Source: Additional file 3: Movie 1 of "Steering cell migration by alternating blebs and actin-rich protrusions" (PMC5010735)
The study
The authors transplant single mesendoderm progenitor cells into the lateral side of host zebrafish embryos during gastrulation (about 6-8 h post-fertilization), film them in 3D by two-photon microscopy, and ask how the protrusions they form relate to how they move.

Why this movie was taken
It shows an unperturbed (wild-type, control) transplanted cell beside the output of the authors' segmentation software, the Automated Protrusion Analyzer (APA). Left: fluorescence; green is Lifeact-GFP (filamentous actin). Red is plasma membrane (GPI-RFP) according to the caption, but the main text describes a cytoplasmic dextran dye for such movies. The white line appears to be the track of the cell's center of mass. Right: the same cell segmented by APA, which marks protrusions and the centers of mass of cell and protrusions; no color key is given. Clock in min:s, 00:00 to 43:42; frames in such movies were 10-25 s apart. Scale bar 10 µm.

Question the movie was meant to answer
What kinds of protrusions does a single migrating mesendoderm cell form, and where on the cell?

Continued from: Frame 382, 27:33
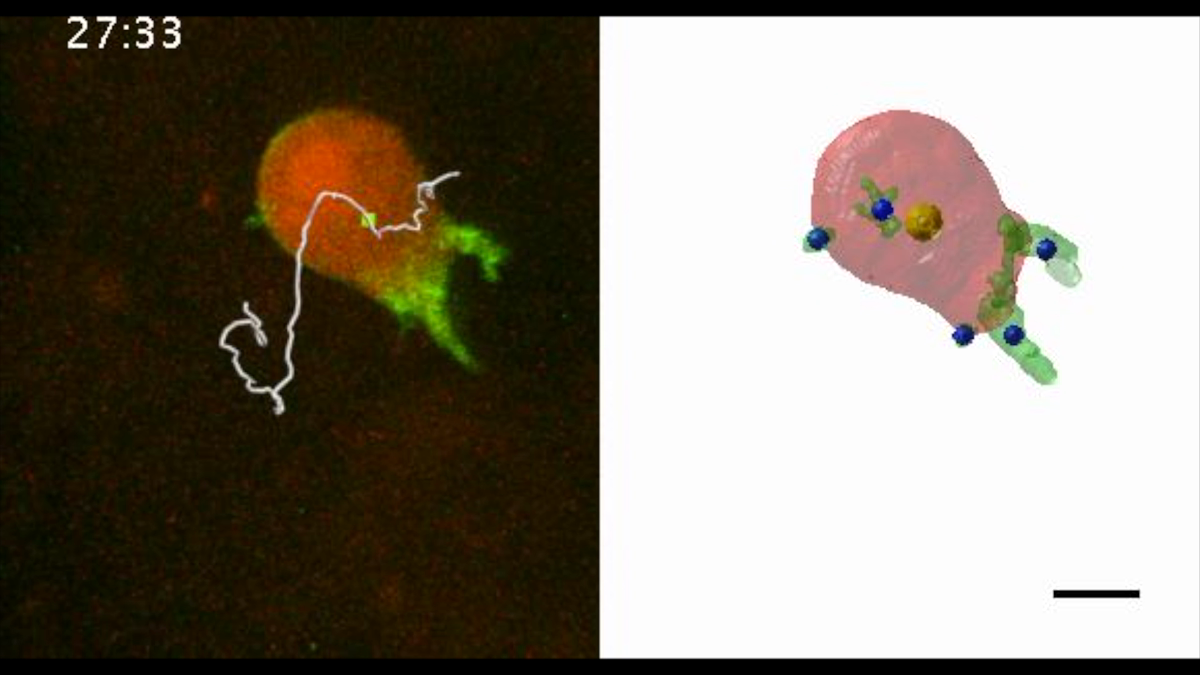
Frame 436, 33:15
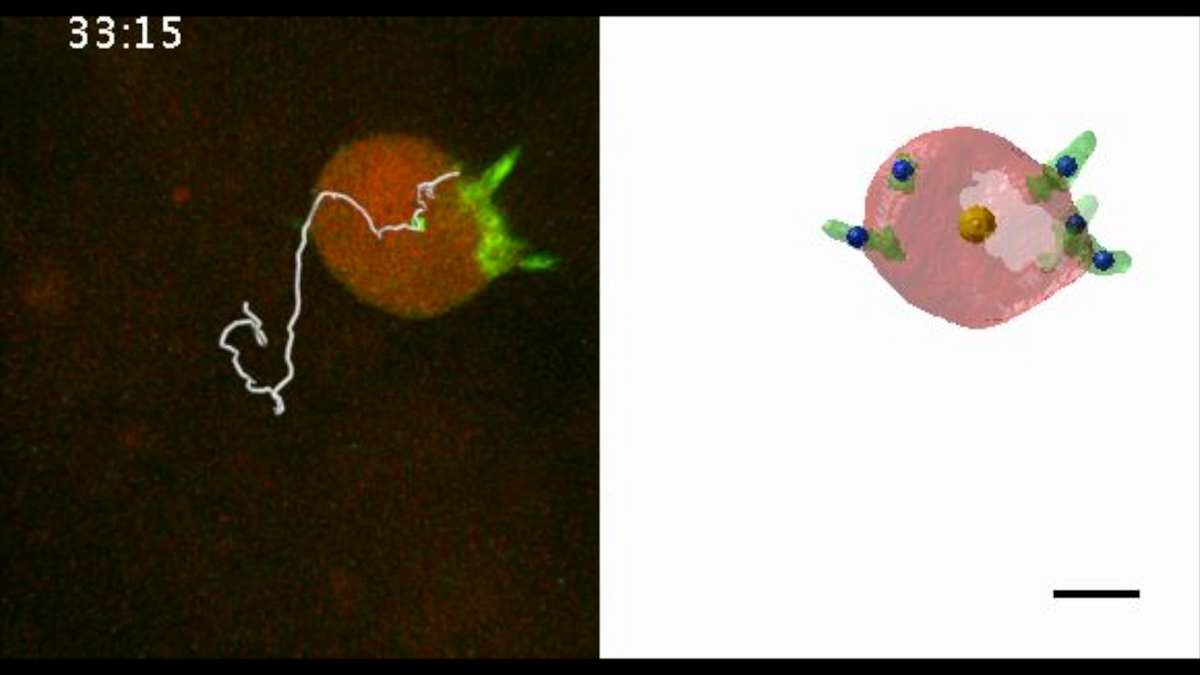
The cell abandons the front it had just built and turns again, about 6 µm of net movement in under 6 min. At 28:30 F-actin masses at the base of the straight prong and the body stretches toward it, as if that prong were being selected. Within a minute this pool is gone and Lifeact forms a crescent on the flank beyond the other prong. The center of mass leaves the old heading from about 28:49, as the pool fades and just before the crescent is obvious, then moves toward the side that now holds the actin. Rounding up of the stretched body may therefore contribute to the start of the turn. My idea of choosing one prong was only briefly right. Disassembly and new assembly probably explain the shift, since the prongs do not rotate with it.

The abandoned prong thins to a strand, apparently separated from the body, and nearly vanishes by 32:18, like a retraction fibre. The crescent ruffles, concentrates into one thick protrusion roughly 12 µm long, then resolves by 33:15 into a band with two spikes, again interconverting forms.

The dye-containing swelling is now left behind: its gap from the cell widens from about 5 to nearly 15 µm with no thread visible, so it is probably shed. It shifts slightly backward, which argues against forward tissue drift carrying the cell. No bleb is evident. The new pale patch in APA's surface may mean that the cell is leaving the imaged depth, which would hide protrusions there.

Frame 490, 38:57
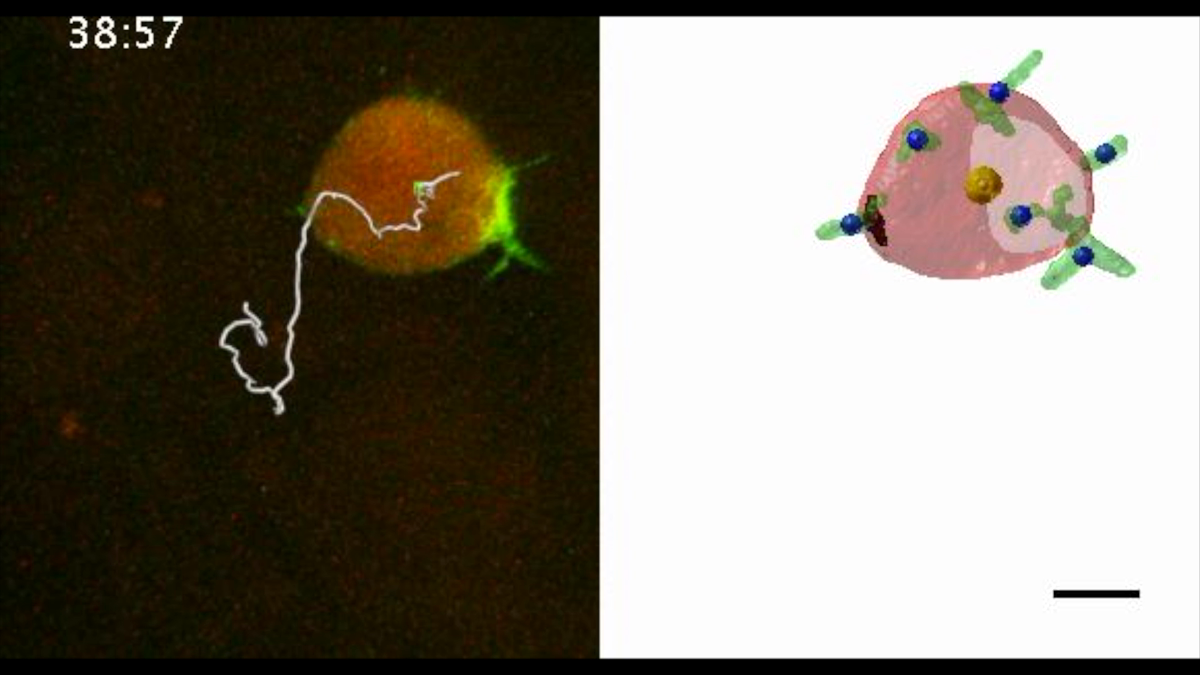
The cell shifts its actin front round its side, moves briefly with it, then stalls as a new front forms on another flank. By 34:12 the actin band is thinner and its two spikes stand far apart. By 35:09 both are gone and Lifeact forms a ruffled crescent displaced toward the current heading, which widens by 37:03 into several patches with short spikes. The center of mass advances nearly 5 µm that way by then, though it was already moving before the crescent shifted, so actin here may sustain the heading rather than initiate it.

From 37:03 the cell stops advancing and slips back by 1-2 µm, while F-actin leaves that side and gathers into one cap by 38:00. By 38:57 the cap narrows and carries branched, filopodium-like spikes. The track later bends toward this flank, so the stall again looks like preparation for a turn, probably through local disassembly and reassembly, although cortical flow is possible.

At 34:31, as the crescent first appears, the flank losing its actin pushes out a smooth, Lifeact-poor, pointed bulge that rounds off by 34:50. APA puts a dark patch on it, so it is a possible bleb, though pulling by the fading spike at its tip could also shape it. Later dark patches overlie actin-rich or unbulged edge, so APA's dark class cannot be read simply as blebs.

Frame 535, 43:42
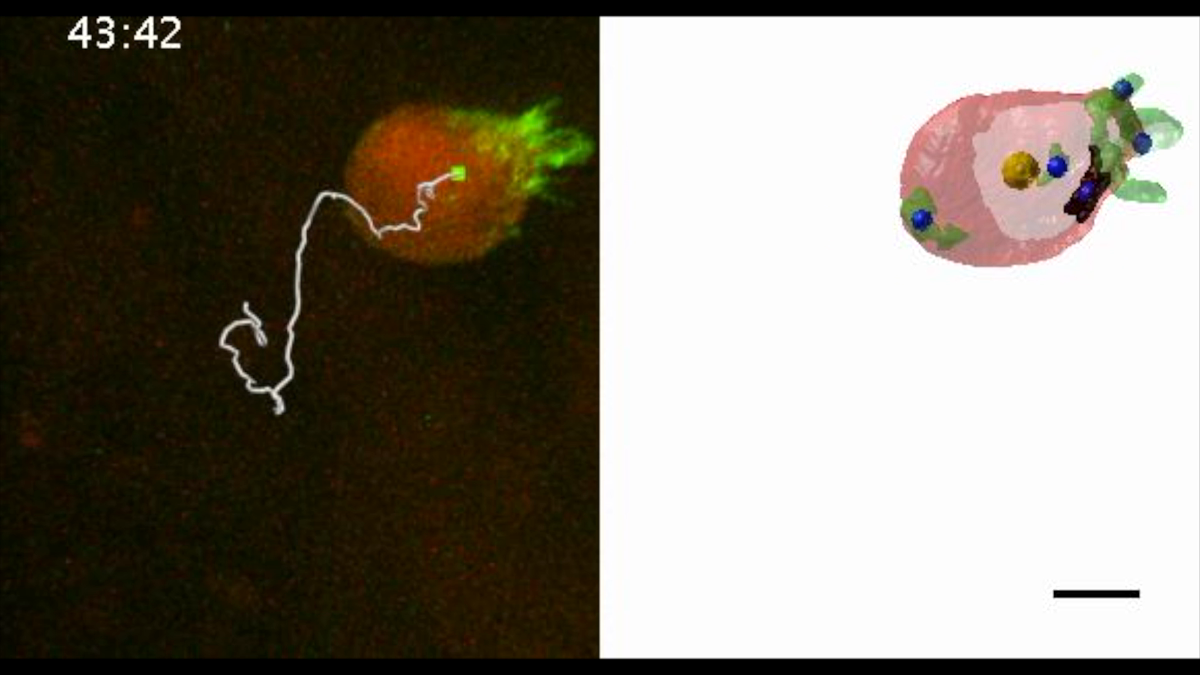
The cell completes the turn prepared during the stall, again moving actin before its body. From 39:35 to 41:10 the cap opens into a broad Lifeact-rich edge with spikes at both corners, while the center of mass shifts by less than 2 µm. By 42:07 F-actin has gathered into a ruffled cap at one corner. The cell then advances about 3 µm toward it in some 95 s. The cap meanwhile resolves into a tuft of thick, actin-rich fingers, and the body tapers toward them, which suggests traction, though adhesion and force are not shown. The other corner's spike and the rear filopodium fade, perhaps through competition for assembly factors.

As the cap condenses at 41:29, a smooth, dye-filled, Lifeact-poor dome swells from the flank beside it, about 1.5 µm beyond the outlines before and after, and is gone by 41:48. This is a likely bleb, timed with the repolarization. APA gives it no dark patch, yet puts dark patches over this Lifeact-rich cap, so its dark class both misses and overcalls such bulges here. Overall, this cell mainly forms interconverting actin-rich filopodia and ruffles concentrated at a shifting front, with scattered filopodia elsewhere and a few brief, bleb-like domes, mostly on actin-poor cortex.

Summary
The cell migrates by repeatedly building an actin-rich front, advancing behind it, dismantling it and building another. Lifeact shows F-actin concentrated at a tapered end at 00:00. It is redistributed by 07:36 and lines the flanks and former rear at 12:21. That rear becomes the new front by 13:18, and the cell makes its longest, straightest run, roughly 20 µm by about 21 min. F-actin then moves to the flank, and two prongs precede the turn seen at 27:33. Another switch follows by 33:15, then a stall near 38 min, and a final turn behind a tuft of thick fingers at 43:42. Net displacement is about 29 µm, well short of the looping path.

Local actin assembly and disassembly, with competition between fronts, probably drives these switches; cortical flow and rotation remain possible. Tapering toward the protrusions suggests traction, but adhesion, force and myosin are not shown. Host-tissue drift probably does not explain the later advance: two dim dye spots beside the cell move backward over that time, at about 0.5-1 µm/min, although they may lie at another depth.

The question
The movie answers this largely for actin protrusions and partly for blebs. The cell clearly forms Lifeact-rich filopodia and thicker fingers (00:00, 27:33, 43:42), and broader ruffled, lamellipodium-like edges (13:18, 19:00, 41:10). These forms interconvert and concentrate at a front that moves around the cell. Isolated filopodia also arise on the flanks and rear, including the long trailing process at 12:21.

Bleb-like domes are fewer and brief. Smooth, Lifeact-poor bulges appear at 03:29-03:48, 09:30, 11:43, 19:19, 21:13, 34:31 and 41:29, mostly on flank or rear cortex with little actin; the one at 21:13 is at the front. They last one or two frames and resemble the blebs in the same study's ezrin-morphant movie, where the same outline test finds them roughly four times as often, though that is one cell each. Neither membrane detachment nor cortex reassembly is resolved here. APA's dark patches match most of these bulges but miss 41:29 and also cover Lifeact-rich edges, so they are not a reliable bleb key. APA sometimes breaks up or misses ruffles and thin processes.

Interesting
1. F-actin and movement point the same way, but neither always leads. Actin turns first, by about a minute, at 22:48-27:33 and 38:00-43:42. The center of mass turns first or together with actin before 07:36, at the reversal near 12:21, around 28:49 and between 33:15 and 37:03. Actin may therefore set some headings and sustain others. Confidence in the alignment is high, but in actin being instructive low. Local photoactivation of Rac should turn the cell if actin is instructive.

2. Most of the possible blebs fall near front loss, reversal, a pause or a shift of front; 09:30, during an advance, is an exception. Cortical weakening might accompany repolarization. Confidence is low to moderate, with seven events in one cell. Membrane, myosin and actin reporters, scored blind in many cells with contractility raised or lowered, would test this.

3. The trailing process develops a dye-containing swelling (12:21). It stays behind, is approached again to about 3 µm by 19-22 min with a Lifeact thread reaching it, and is finally left about 25 µm behind. It was thus probably tethered at first and shed after about 27 min. It could be a retraction fibre's remnant; migrasomes on such fibres are known in zebrafish gastrulae [PMC10698254]. Laser cutting would test tension, and a Tspan4 marker would test whether it is a migrasome.

